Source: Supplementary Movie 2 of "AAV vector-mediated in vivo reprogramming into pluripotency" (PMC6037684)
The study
The authors build adeno-associated virus (AAV) vectors, each carrying one of the reprogramming factors Oct-3/4, Klf4, Sox2 and c-Myc, and test them in cultured mouse embryonic fibroblasts (MEF) and in adult mice.

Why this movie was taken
It is part of the characterisation of colonies derived in culture. MEF (from C57BL/6 mice) received the four vectors in the AAV-DJ capsid, with the SFFV promoter, at 1×10^4 vector genomes per cell and a 4:1:1:1 O:K:S:M ratio. The resulting iPSC colonies were then kept without LIF, a factor included in the stem cell medium. This is the second of two independent examples. It is a single-panel, live view through an Olympus CKX41 microscope with an AmScope MD800E camera. No fluorescent marker or stain is described, so the blue and brown tones should not be read as reporters. The first frame is almost black. Frame interval, magnification and scale are not given; no clock or scale bar is visible in the frames supplied.

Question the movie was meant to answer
What do cells in these colonies look like and do when cultured without LIF, and does this differ across the field?

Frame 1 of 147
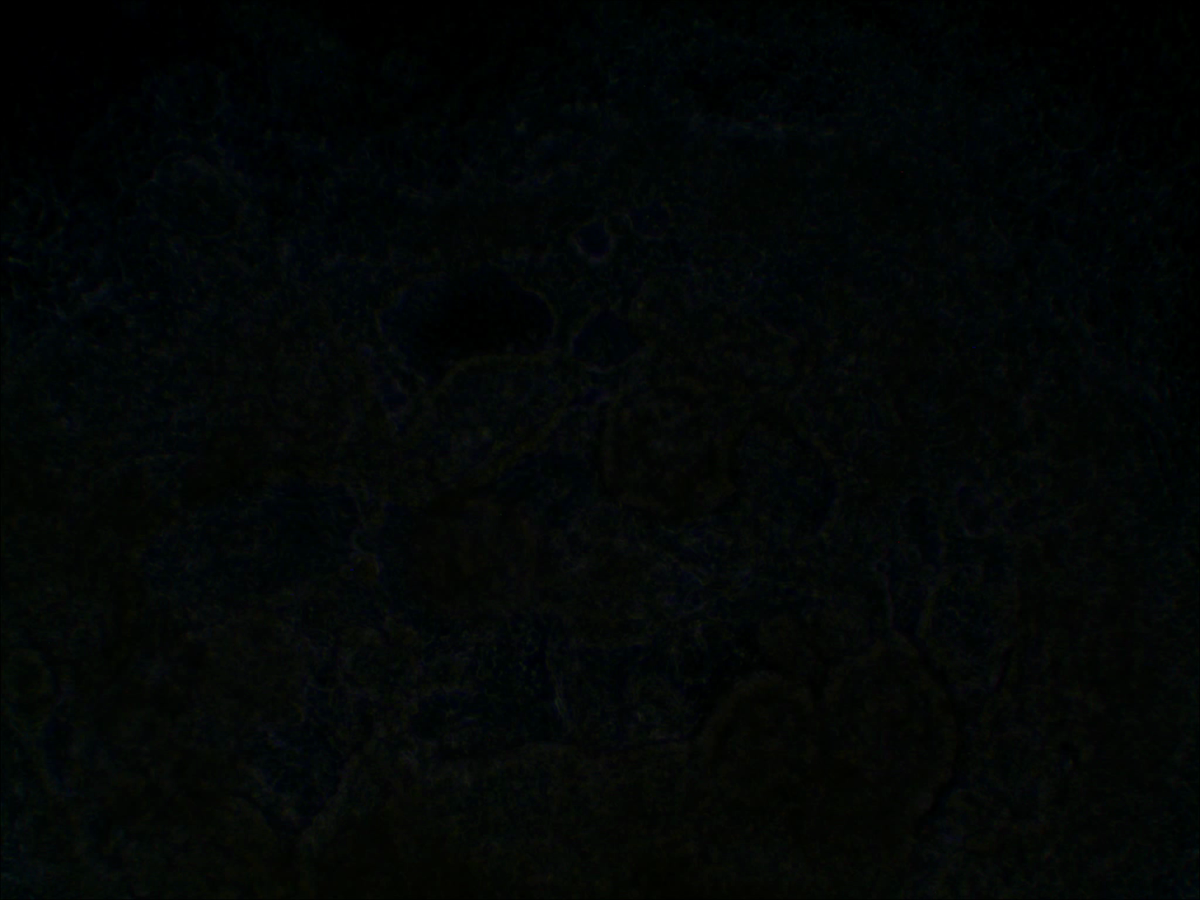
These mouse fibroblasts have been reprogrammed to pluripotency, and their colonies are now being cultured without the signal that helps hold them there. The AAV vectors delivered Oct-3/4, Klf4, Sox2 and c-Myc, which in established iPSC restart the cell's own pluripotency network. In mouse pluripotent cells generally, LIF acts through its receptor, gp130 and STAT3 to sustain that network; once it is withdrawn, cells tend to leave self-renewal and differentiate, often into neighbouring patches of different germ-layer fates. The movie therefore probes what these cells become, and whether any patch gains a visible function: coordinated contraction, for example, would point to cardiac-type muscle.

The culture already looks like a thick, uneven tissue rather than a set of compact, smooth-edged stem cell colonies. Dense rounded lobes and nodules with distinct rims adjoin thinner areas and clearer, sharply bounded spaces, which may be gaps or fluid-filled cavities. This patchiness fits cells that have piled up and begun to organise differently from place to place, probably through differentiation, although overgrowth alone could produce some of it. Contrast here comes from tissue thickness and refraction, and the frame is nearly black before brightening, so individual cells and their identities cannot be resolved. A single frame also cannot show whether any region is active.

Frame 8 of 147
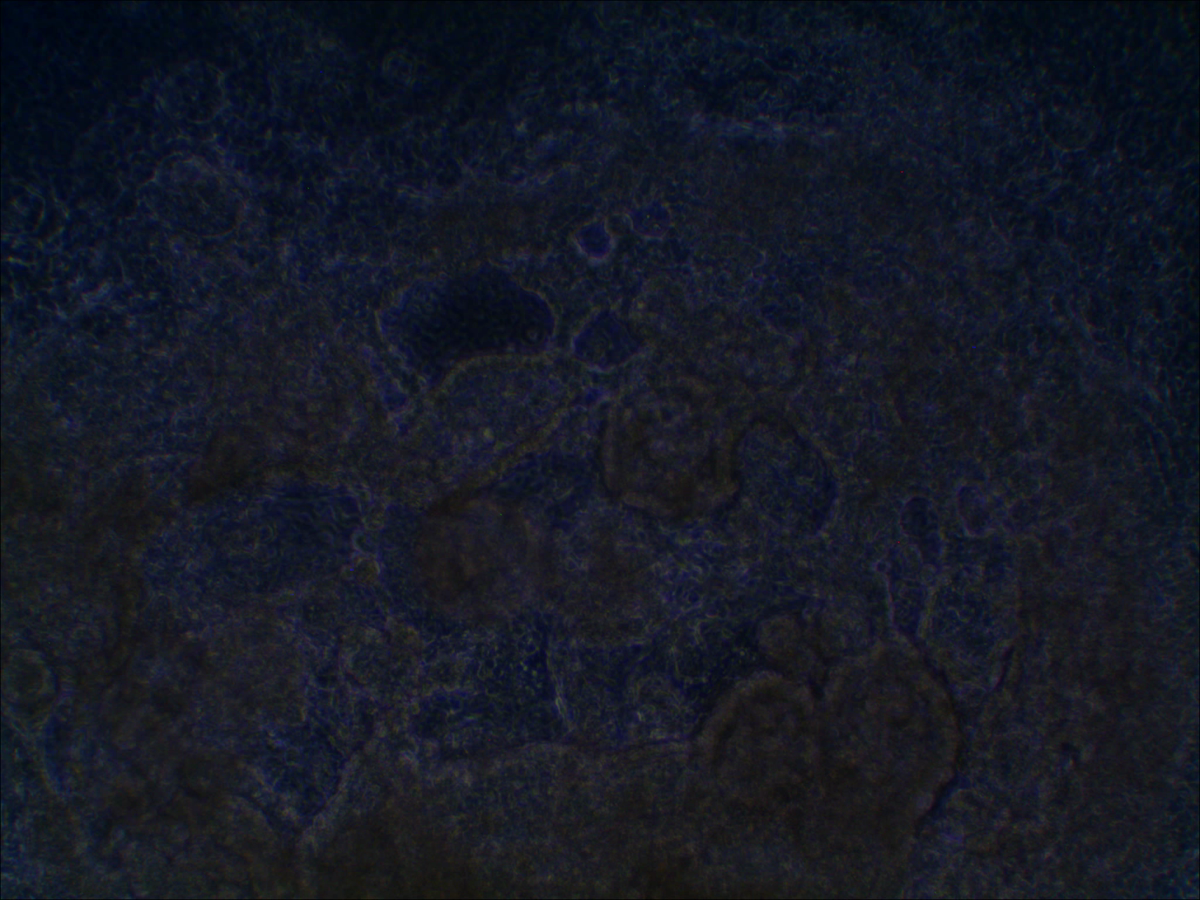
Cells in the thin sheet between a compact mass, a thick-rimmed nodule and the paired lobes shift abruptly out of their resting arrangement at frame 7, and are still displaced in the current frame. A patch in the thick tissue on the side of the mass away from the nodule also shifts at frame 8. The sudden brightening itself is shared by the whole field and reflects exposure or a fade-in, but these displacements are not shared: the nodule and lobes keep their pattern in the same dim light. A change within one frame, confined to patches, is too fast for growth or migration and suggests contraction, although one event in such poor light cannot show that it is reversible.

With more light, thick lobes with smooth, continuous edges stand out beside thinner, textured cell layers. Such edges suggest that the cells within each lobe adhere strongly, perhaps with an epithelial-like outer layer. Compact masses and cavities like these often form in differentiating mouse pluripotent cultures, which fits LIF withdrawal here, but shape alone cannot assign a germ layer.

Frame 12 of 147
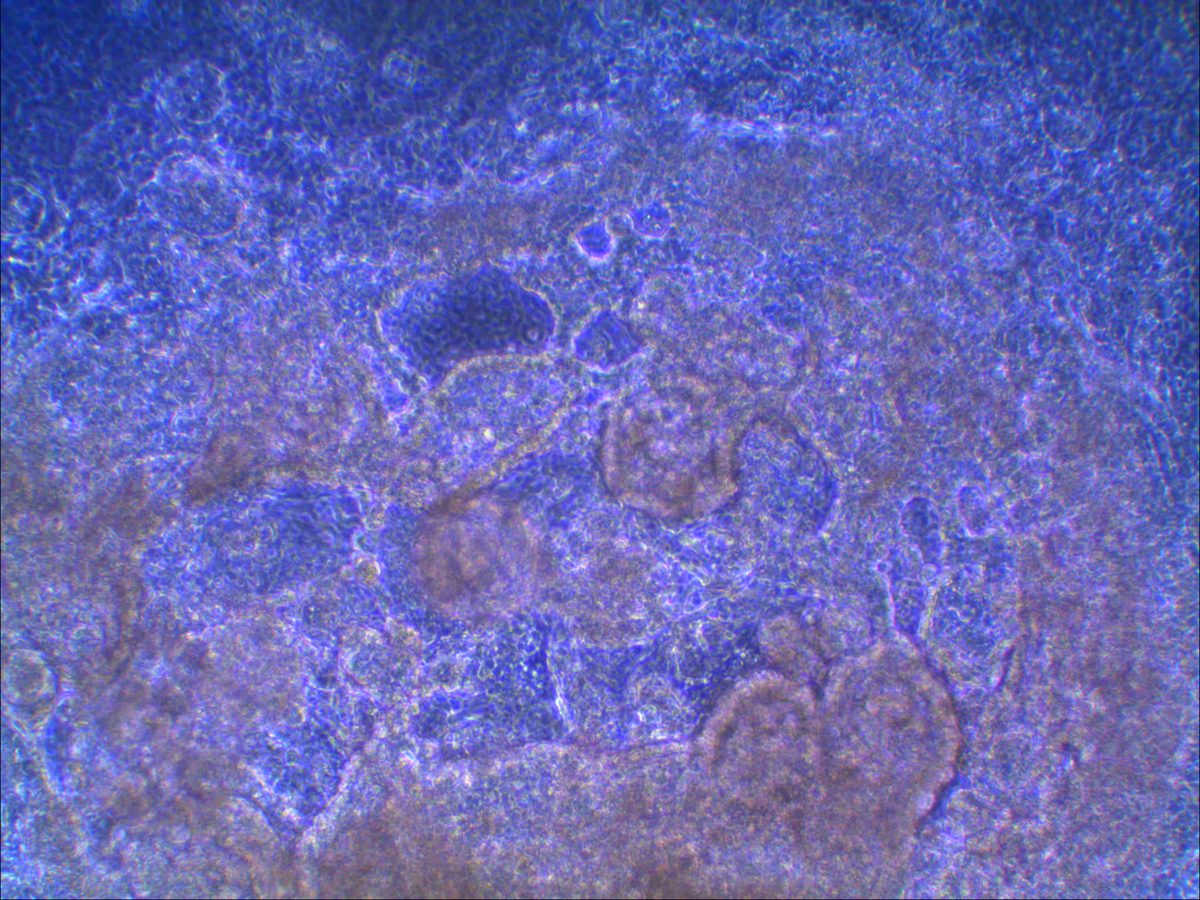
Several patches of tissue now move in turn, each within a frame or two, so this culture probably contains more than one contractile group of cells. The thin sheet has returned to its resting arrangement by frame 9, which makes its shift reversible. The tissue beside the largest clear space, together with the adjoining part of the compact mass, is displaced at frames 9 to 10 and back by frame 11. In the current frame the core of the mass shifts, and so does a second patch of the thick tissue away from the nodule, nearer to the mass than the first. Quick, reversible movement of this kind fits actomyosin shortening in muscle-like cells, though the light is still settling.

The cells have also built distinct structures side by side. Band-like walls border the largest clear space, and the nodule has a thick rim around a mottled interior, as in differentiating embryoid bodies, although folded tissue edges could look alike. The clear space shows a fine mottle, so it may be floored by a thin cell sheet.

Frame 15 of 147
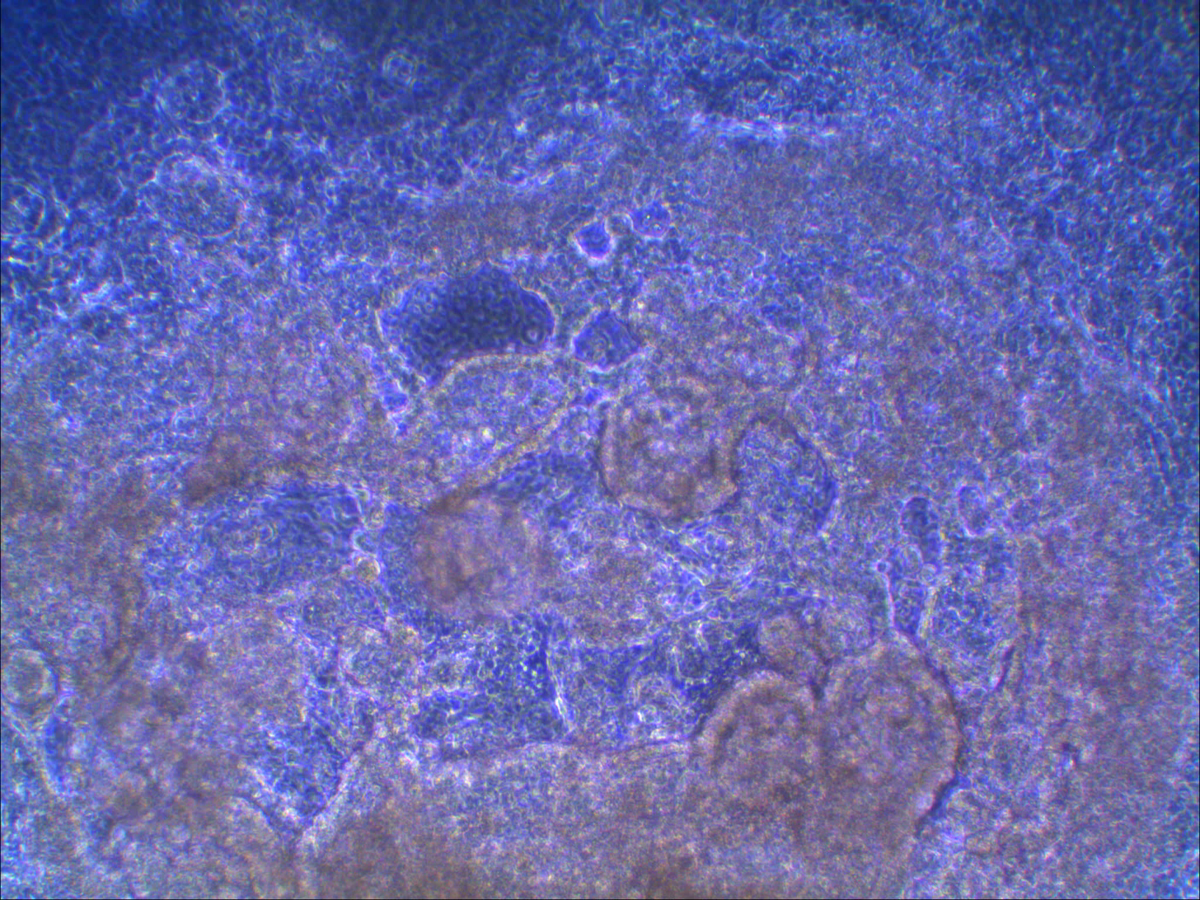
The thick-rimmed nodule contracts slightly and begins to let go in this short stretch, so it joins the moving patches. Its interior shifts at frames 13 to 14 and is back in place by the current frame, while its outline barely changes, which suggests that the shortening cells lie inside the rim. The nearer patch of thick tissue away from the nodule finishes its own movement by frame 14. In the current frame the tissue beside the largest clear space shifts again, about six frames after its last movement, and tugs the adjoining mass with it.

These movements are out of step with one another. If the cells are cardiac-type, each patch is probably fired by its own pacemaker cells, with weak electrical coupling between patches. The paired lobes and the floor of the clear space keep their pattern in the same frames, so a focus or illumination change cannot explain the movement.

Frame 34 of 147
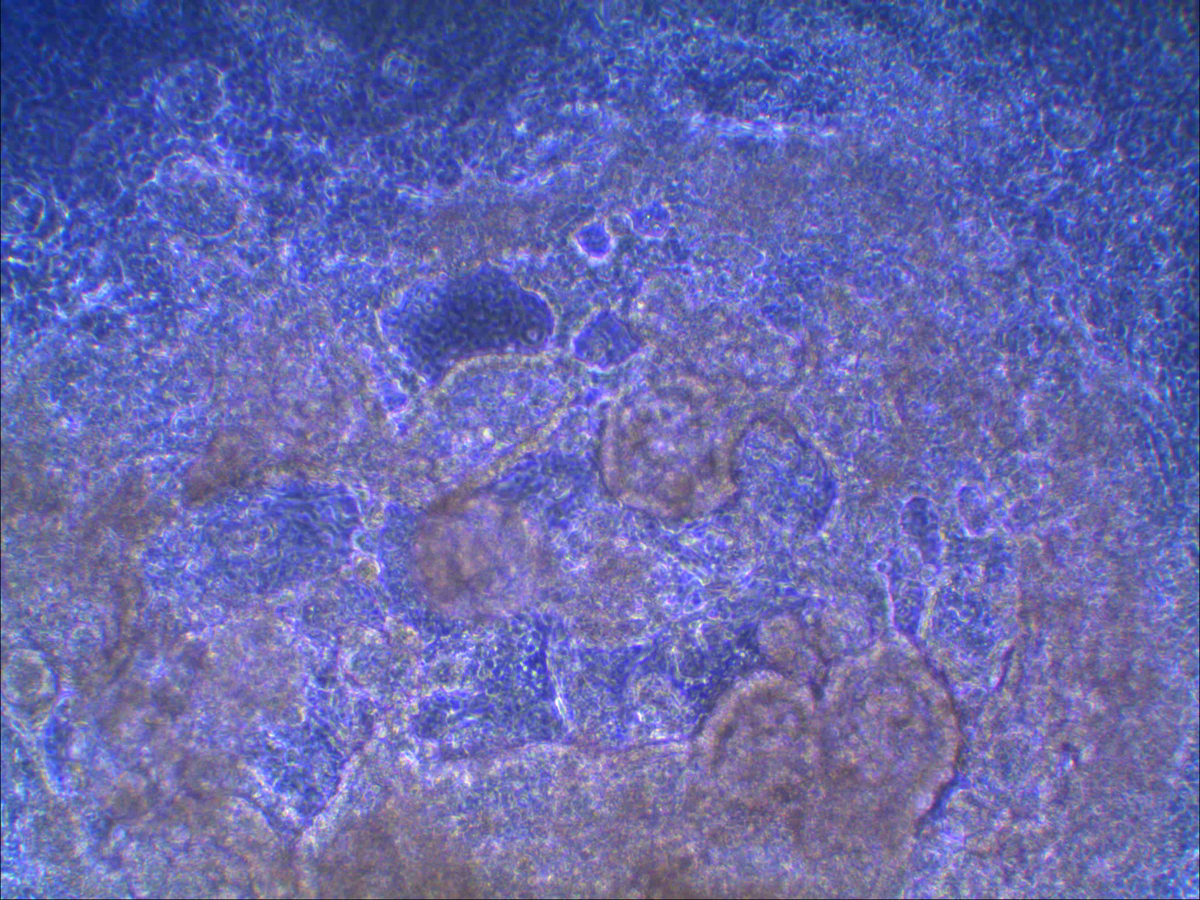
The culture is beating in at least six places, each to its own timing. The compact mass contracts at about frames 17 and 26: its cells sweep a few percent of the mass's width toward the wall junction and the nodule-facing border, while the wall end slides the opposite way. The thin sheet draws its cells together at frames 18 to 19 and 29, shortly after each beat of the mass. The nodule moves at frame 24, and the two patches of thick tissue away from it move at about 19 and 26 (farther) and 23 and 33 (nearer). The tissue beside the largest clear space is fastest, moving at about 21, 28 and 34, and one paired lobe shifts weakly at 16, 24 and 33.

Each event lasts about three frames and reverses fully, as expected of calcium-triggered actomyosin shortening. Spontaneous repetition favours cardiac-type cells, which commonly begin to beat after LIF removal from mouse iPS cells grown as embryoid bodies [PMC3827186]. The separate timings suggest several foci with their own pacemakers rather than one coupled sheet. No marker identifies the cells.

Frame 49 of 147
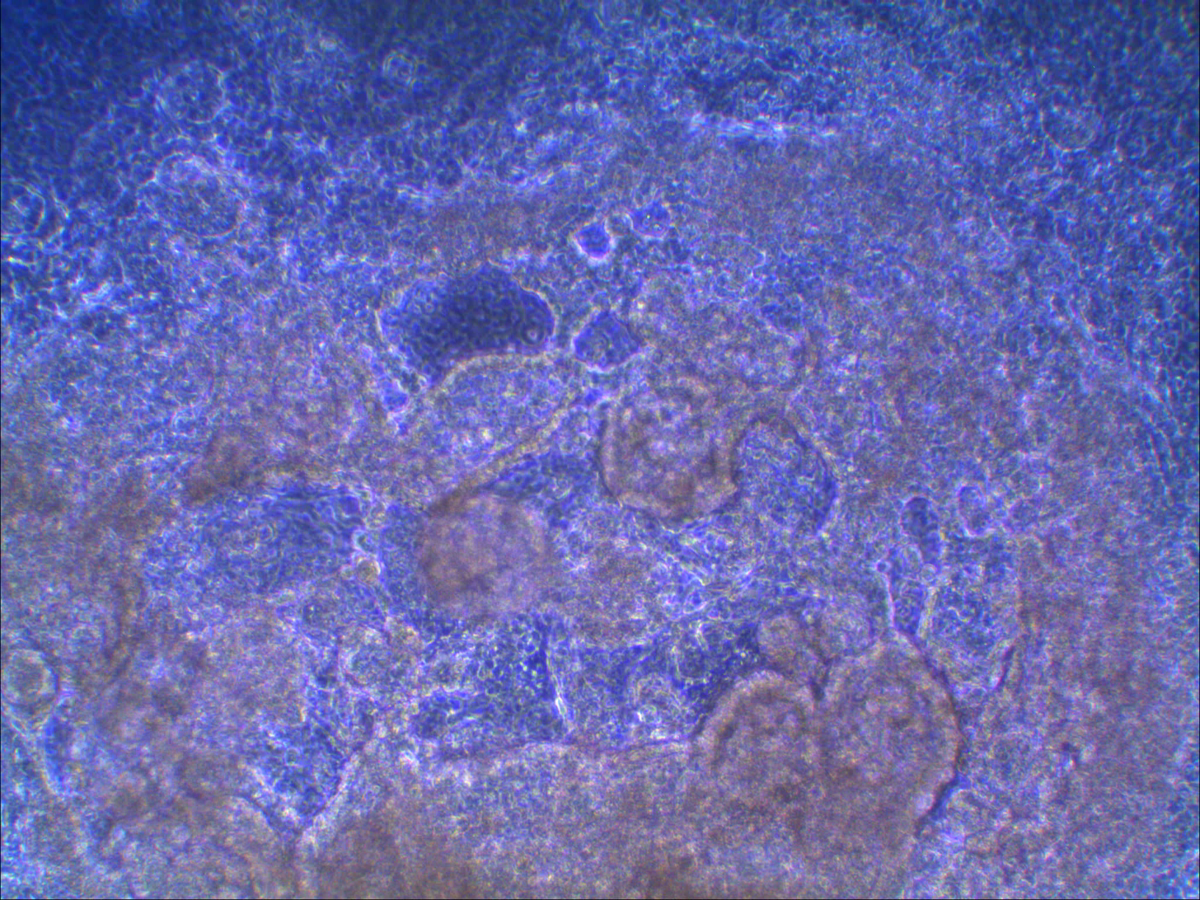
The compact mass contracts at frame 38 and again in the current frame, 11 frames later. Its cells sweep toward the wall junction and the nodule-facing border, so that border becomes rounder and sharper, then return. Between these beats the core of the mass moves alone at about frames 35 and 43, so a second, faster group of cells seems to sit inside it. The thin sheet draws together at frames 40 to 41, three frames after the mass, as it did before.

The other foci keep their own time. The nodule contracts at about 35 and 46, again 11 frames apart, and the tissue beside the largest clear space at about 40 and 46. The two patches of thick tissue away from the nodule move at 37 and 45 (farther) and 43 (nearer). Such quick, repeated shortening is probably triggered by calcium rises shared among coupled cells within each focus. The mass and thin sheet may be linked with a delay, since each sheet beat has followed a mass beat, but smooth or skeletal muscle remains possible without markers.

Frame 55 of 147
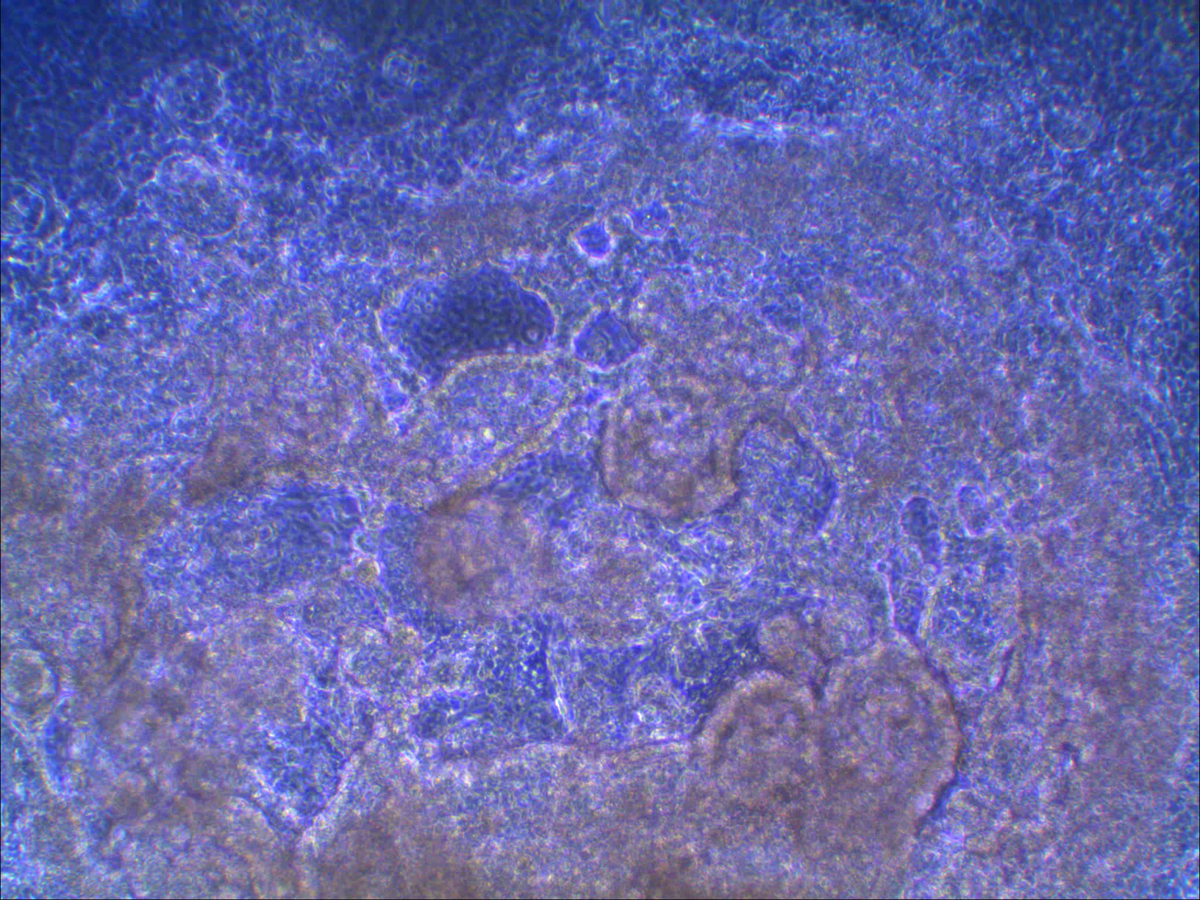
The cells in the compact mass relax, and the thin sheet beside it contracts in turn. The mass loses its sharp, rounded border within a frame or two of its beat at 49, which fits calcium being cleared from the cytosol and the stretched surroundings recoiling. The sheet then draws its cells together, peaking at frame 53 and easing by frame 55. Its cells converge on a centre well away from the mass, so it is shortening itself, not simply being pulled.

The tissue beside the largest clear space and the nearer patch of thick tissue away from the nodule also move near frame 53, and one paired lobe shifts weakly near frame 51. The thick-rimmed nodule rests throughout. The sheet follows the mass by about four frames. A slow conducting bridge could explain that delay: in other work, fibroblasts placed between cardiomyocytes slow propagation markedly [PMC3123623]. Two independent pacemakers of similar rate remain possible.

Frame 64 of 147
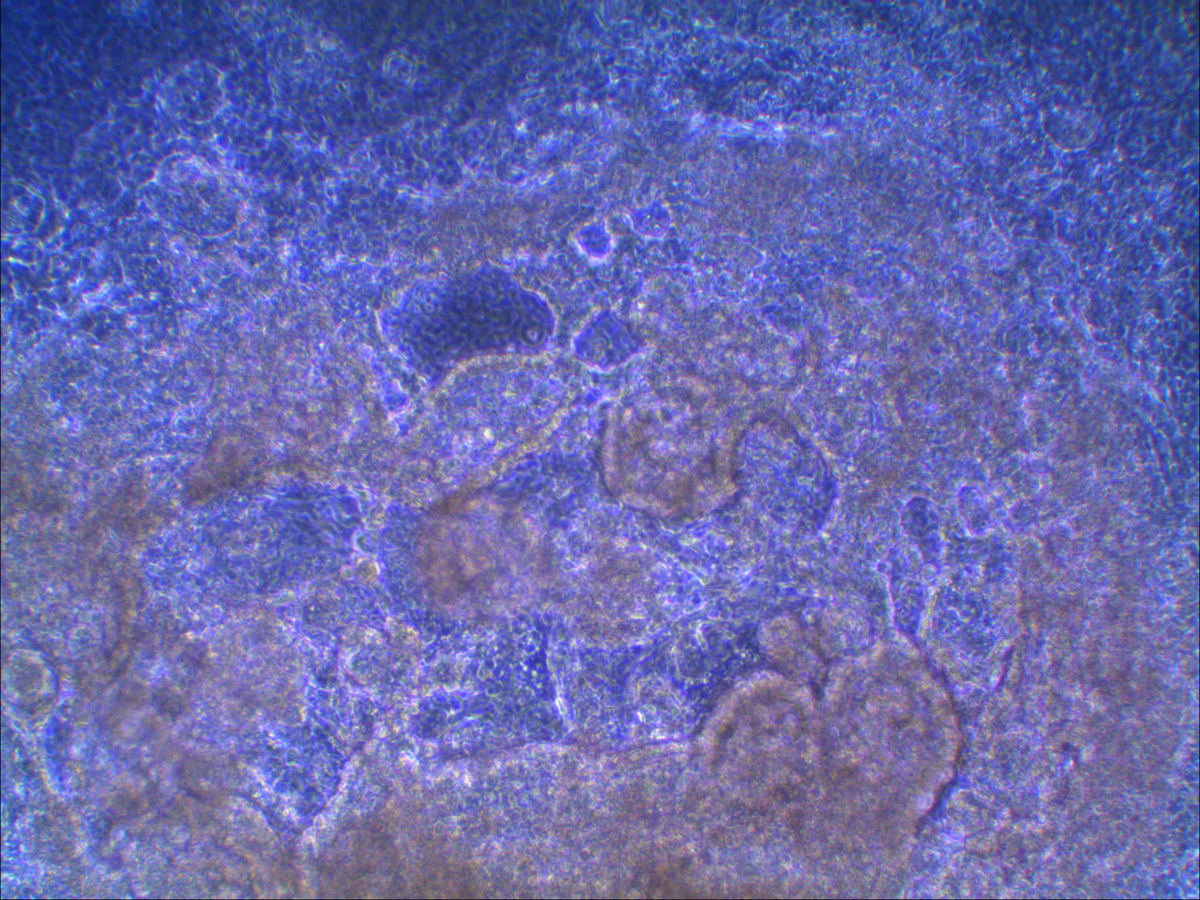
The compact mass goes through another contraction: its cells tighten at frames 57 to 58 and rest again by about frame 60. This beat comes only eight to nine frames after the one at 49, shorter than the previous gaps of about 11 or 12, so its firing is irregular. The core of the mass moves at about frame 58 or 59, close enough to blend with this beat.

The thin sheet contracts again at frames 61 to 62, about nine frames after its last beat. Its gap has shortened along with that of the mass, which strengthens the idea that the two are coupled with a delay. The thick-rimmed nodule contracts at frames 57 to 58, still 11 frames after its previous beat, so it keeps a steadier rhythm of its own and coincides with the mass here by chance. The tissue beside the largest clear space moves at 59, and the farther patch of thick tissue away from the nodule at 56 and 63. Within each focus, shortening is complete in one or two frames and release is only slightly slower.

